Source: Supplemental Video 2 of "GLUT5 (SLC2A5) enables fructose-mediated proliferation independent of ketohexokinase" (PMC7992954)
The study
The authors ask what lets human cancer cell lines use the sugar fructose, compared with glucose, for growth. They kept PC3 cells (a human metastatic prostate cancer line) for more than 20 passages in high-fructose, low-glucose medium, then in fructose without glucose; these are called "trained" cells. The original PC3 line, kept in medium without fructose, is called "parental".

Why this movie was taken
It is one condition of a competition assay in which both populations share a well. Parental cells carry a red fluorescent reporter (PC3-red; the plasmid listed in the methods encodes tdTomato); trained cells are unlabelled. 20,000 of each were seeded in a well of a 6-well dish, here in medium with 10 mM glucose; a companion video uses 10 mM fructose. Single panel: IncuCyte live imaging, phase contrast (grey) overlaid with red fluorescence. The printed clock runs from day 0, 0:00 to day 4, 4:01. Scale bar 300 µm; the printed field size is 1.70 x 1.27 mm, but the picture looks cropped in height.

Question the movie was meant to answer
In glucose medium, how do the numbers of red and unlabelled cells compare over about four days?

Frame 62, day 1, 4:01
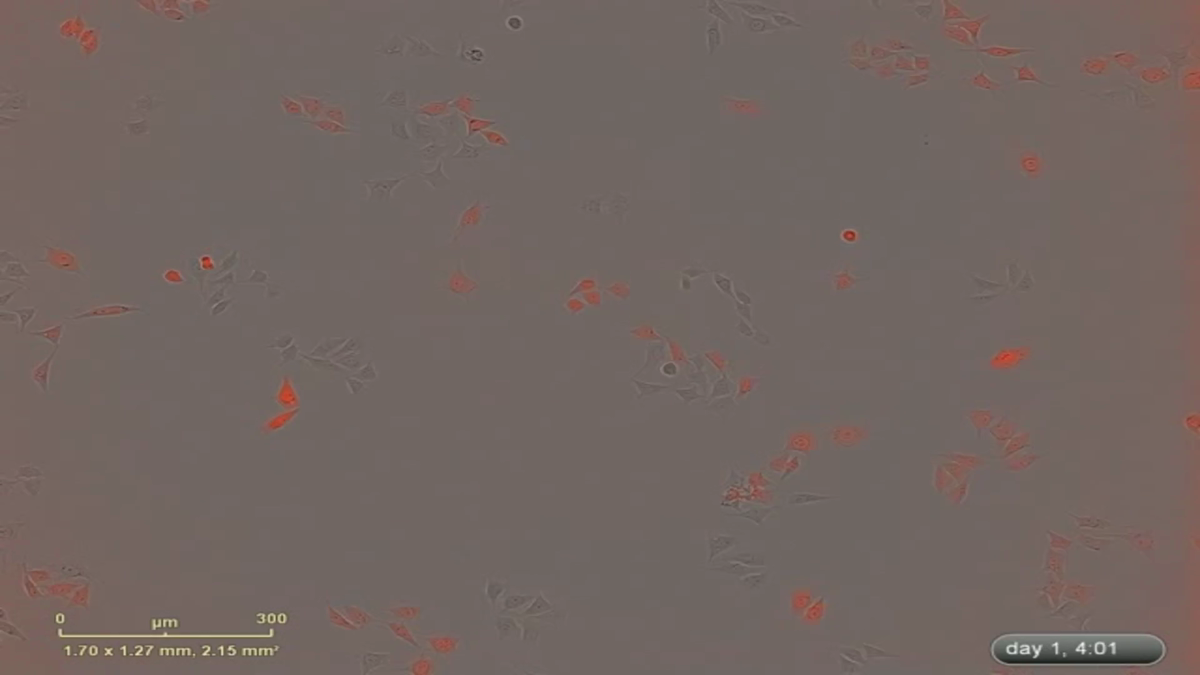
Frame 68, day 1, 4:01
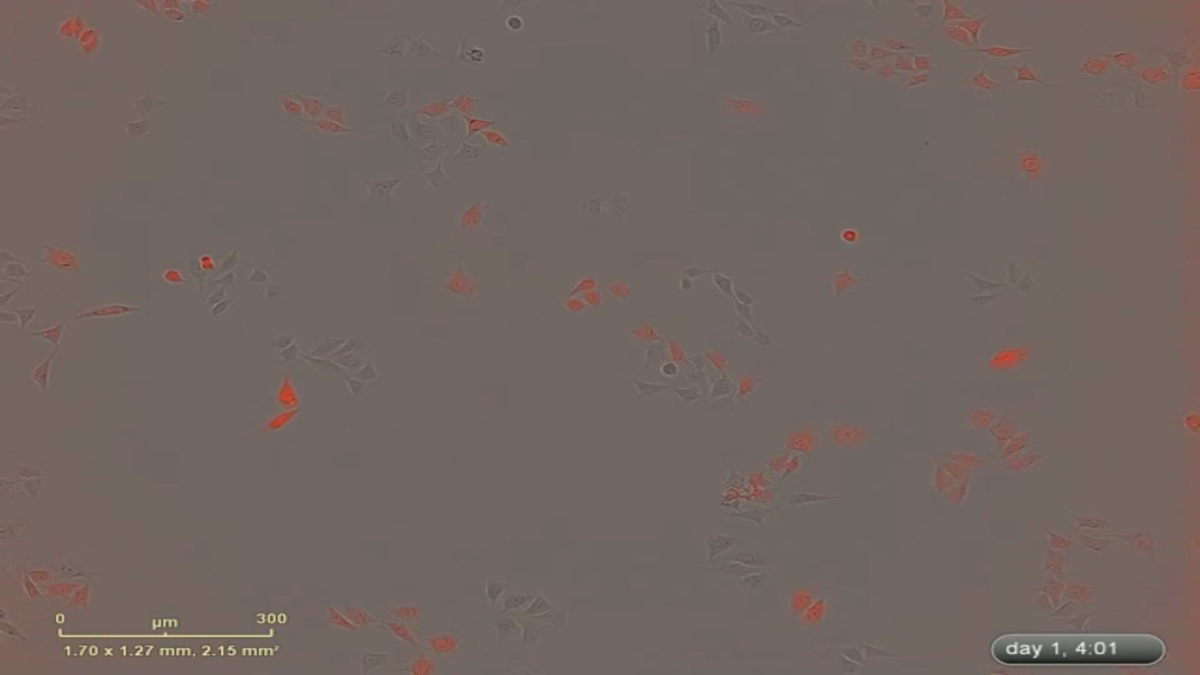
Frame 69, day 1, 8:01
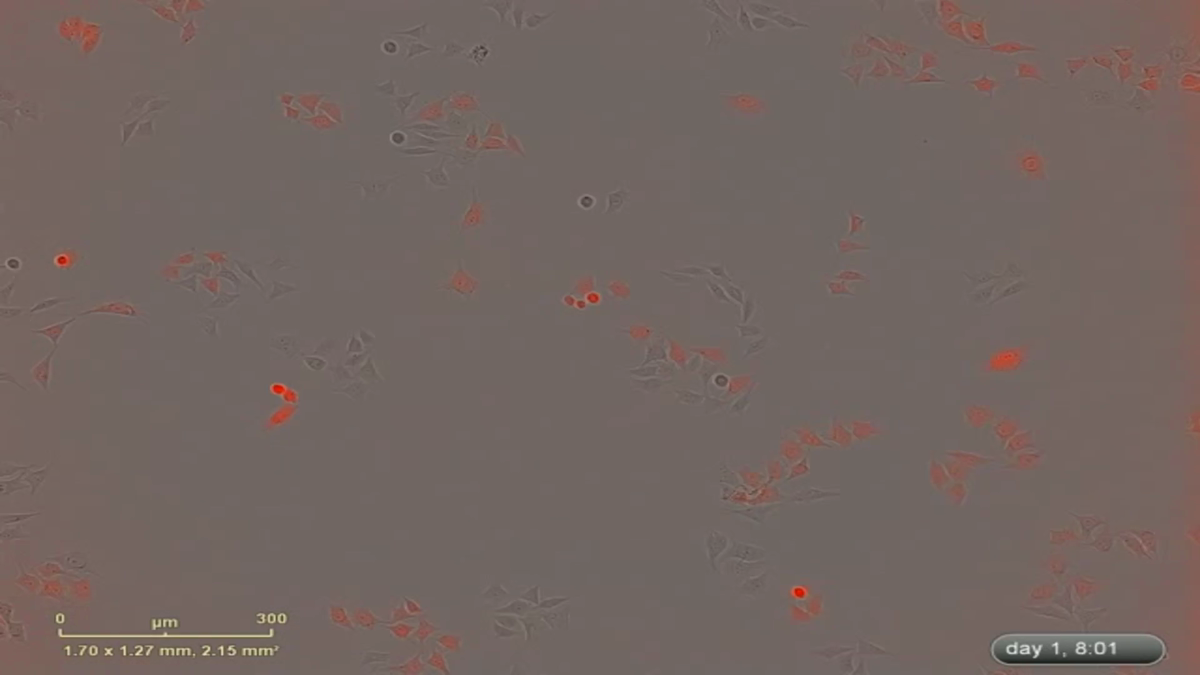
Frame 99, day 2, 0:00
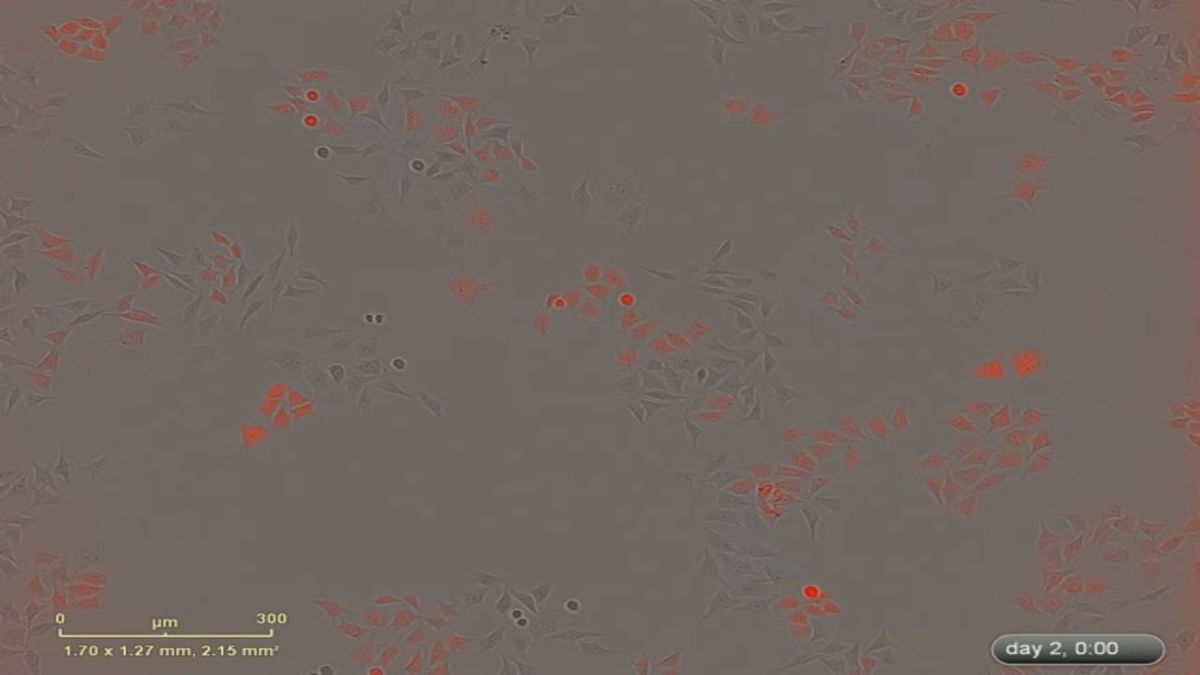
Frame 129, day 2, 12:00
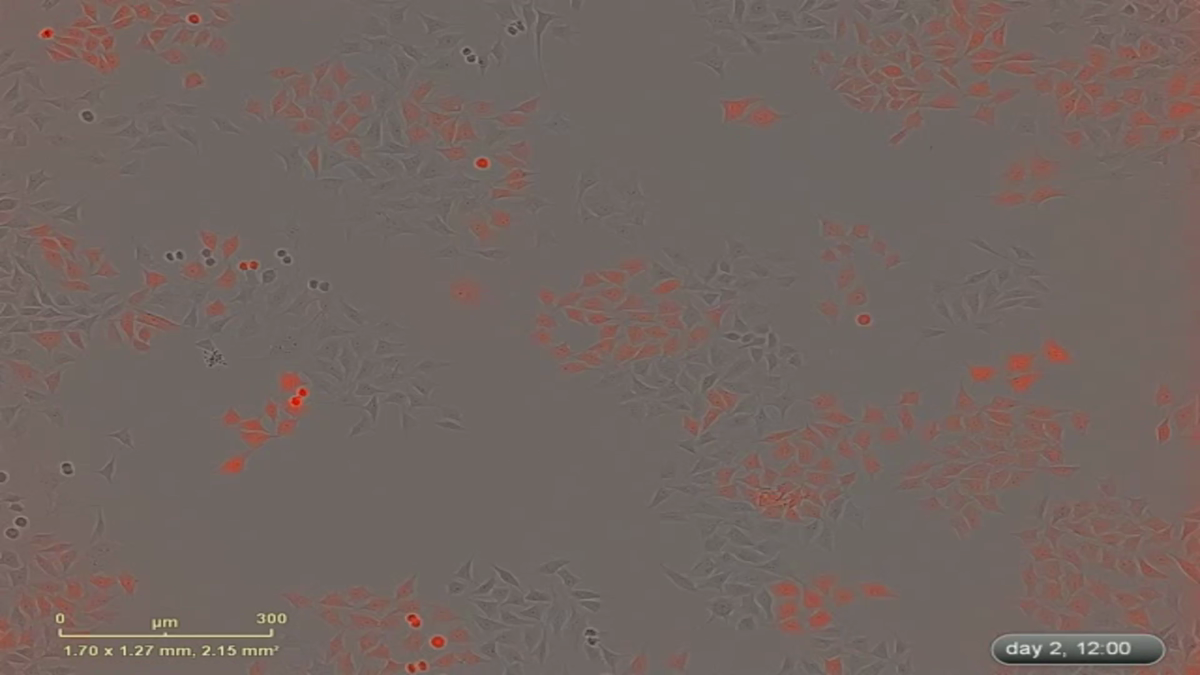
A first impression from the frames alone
Parental and trained neighbours appear to enter mitosis in the same local windows. Seen: at day 1 20:00 and again at day 2 12:00, unlabelled doublets and rounded tdTomato cells occur together in the left mixed cluster. Rounded parental cells were there at day 1 4:01, and rounded cells return at day 3 1:11-4:01. At day 3 0:00, trained spheres sit just above a parental colony that contains about eight spheres, and most of both groups have flattened 71 min later. Shared recent ancestry explains synchrony within a clone but not across two separately kept lines. Inference: local cues such as released space, secreted factors, contact or mechanical tension could align neighbours. Two clones with similar cycle lengths and a chance shared phase is the simplest alternative.

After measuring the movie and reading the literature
Mixed neighbours sometimes divide together, mostly by family
In one of three mixed patches traced, red parental and unlabelled trained prostate cancer cells keep dividing in the same windows, starting at their first filmed division; across the field, cells of the same line divide together locally, but an extra effect between the two lines is not established.

The decisive tests cannot be run on this film: cells were not tracked as families, and there is no barrier or mixed-medium control. About 31 real images, mostly 4 h apart, catch only some divisions.

The pictured coincidences are real. In the left mixed cluster, four unlabelled events and one red occur together at day 1 20:00 and again at day 2 12:00; at day 3 0:00, eight red and four unlabelled lie together near the right-central colony. But up to day 2 20:00 only 2 of 7 red events in the left box fall in those two bursts (3 of 7 with day 1 4:01).

Traced by eye, one of three mixed patches stays in step. The left cluster starts as one red and two unlabelled cells, both kinds divide between the day 0 8:01 and 12:00 images, and windows recur about every 16 h. This may be one match handed down, although a red process already touched an unlabelled cell beforehand. The other two patches share at most one window.

Across 250 unlabelled and 226 red events, same-line pairs within 60 px are 1.8-1.9 times expected and cross-line pairs 0.91 times. Halves of one line are locally in step in glucose. The closest available version of the reader's test, shifting local patches and not true clones, gives cross-line p 0.08-0.09 with all data and 0.21-0.32 without the two chosen regions.

Some results go the other way. Cross-line pairs are in excess at 50-70 h (1.47x at 100 px, p 0.023; 1.67x at 150 px, p 0.003), two of nine such tests, with a null that ignores family bursts. Patches in phase within 2 h number 2/13, 9/18, 9/19 and 4/16 on four overlapping grids, against 25-29% for distant pairs. Dropping only the right-central region gives p 0.04-0.08, and one whole-map test gives p 0.014. In fructose, unlabelled halves are not significantly in step, so the same-line result is claimed for the glucose film only. Implanted 20% coupling was detected in 93% of runs, but with unclustered events.

Best reading, at about 70%: local same-line synchrony is seen; shared ancestry as its cause, and chance matching of some founders, are inferred. A local cue between lines is not supported but not excluded (about 15%). Fig. 2 and the passages read do not report division timing. The nearest opened paper, PMC7018508, shows related cells keeping similar cycle lengths to second cousins; only the unproven cross-line excess would be new.

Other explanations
1. Local cue aligning neighbours of both lines, about 15%. For: items a-c above; in the left cluster a red process already touches the neighbouring unlabelled cell in the d0 8:01 image, before the first shared division, so early contact is not excluded. Against: 0.91x at 60 px where contact is closest; two of three traced patches staggered; signal depends on the left cluster. 
2. Well-wide timing from plating or medium change, about 8%. For: common plating; some d0 8:01-12:00 divisions in both lines. Against: global counts diverge (d1 12:00, 1 unlabelled and 9 red; d1 16:00, 8 and 4), global rate is divided out, and far patches match at about chance. 
3. Silenced reporter or label error, about 3%. For: lines are mixed closely and reporter silencing was not tested. Against: bimodal redness, separate founders at frame 1. 
4. Repeated frames or clock, about 1%. Repeats exist; one image per time point used. 
Remainder: mixtures or causes not considered.

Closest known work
PMC7018508 (passages read; eLife 2020, human neuroblastoma and mouse ES cells): cycle lengths correlate among relatives up to second cousins; no significant spatial differences in cycle length on a 4 x 4 grid. Same: relatives keep similar timing for generations. Differs: tracked lineages, one line, cycle length and not coincidence of mitoses between lines. 
PMC9822260 (passages read; eLife 2022): inherited factors explain interdivision-time patterns in bacteria, fibroblasts and cancer cells; it reuses published data and assigns neuroblastoma a mainly aperiodic pattern. No mixed lines. 
PMC12271079 (abstract only): model of inherited transcription rates. 
PMC7992954 (source, passages and Fig. 2): no division timing. 
Left as new: only an unproven cross-line excess. Ten searches were not all on this point; those on neighbour synchrony gave no direct match in titles and openings.

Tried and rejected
Red mask includes a vignetted lower-right corner; gated by texture, not fully removed. Random-placement null ignores family bursts, so its cross-line p values are too small by an unknown amount. Phase counts change with grid position (2/13 against 9/18 at the same tile size), so no single grid was used as proof. Periods in a check were set after the first results. Implant test uses unclustered events. Images after d3 12:00 excluded from main-movie tests (blended frames, crowding). My earlier statement that the left-cluster match came before contact was too strong and is withdrawn.

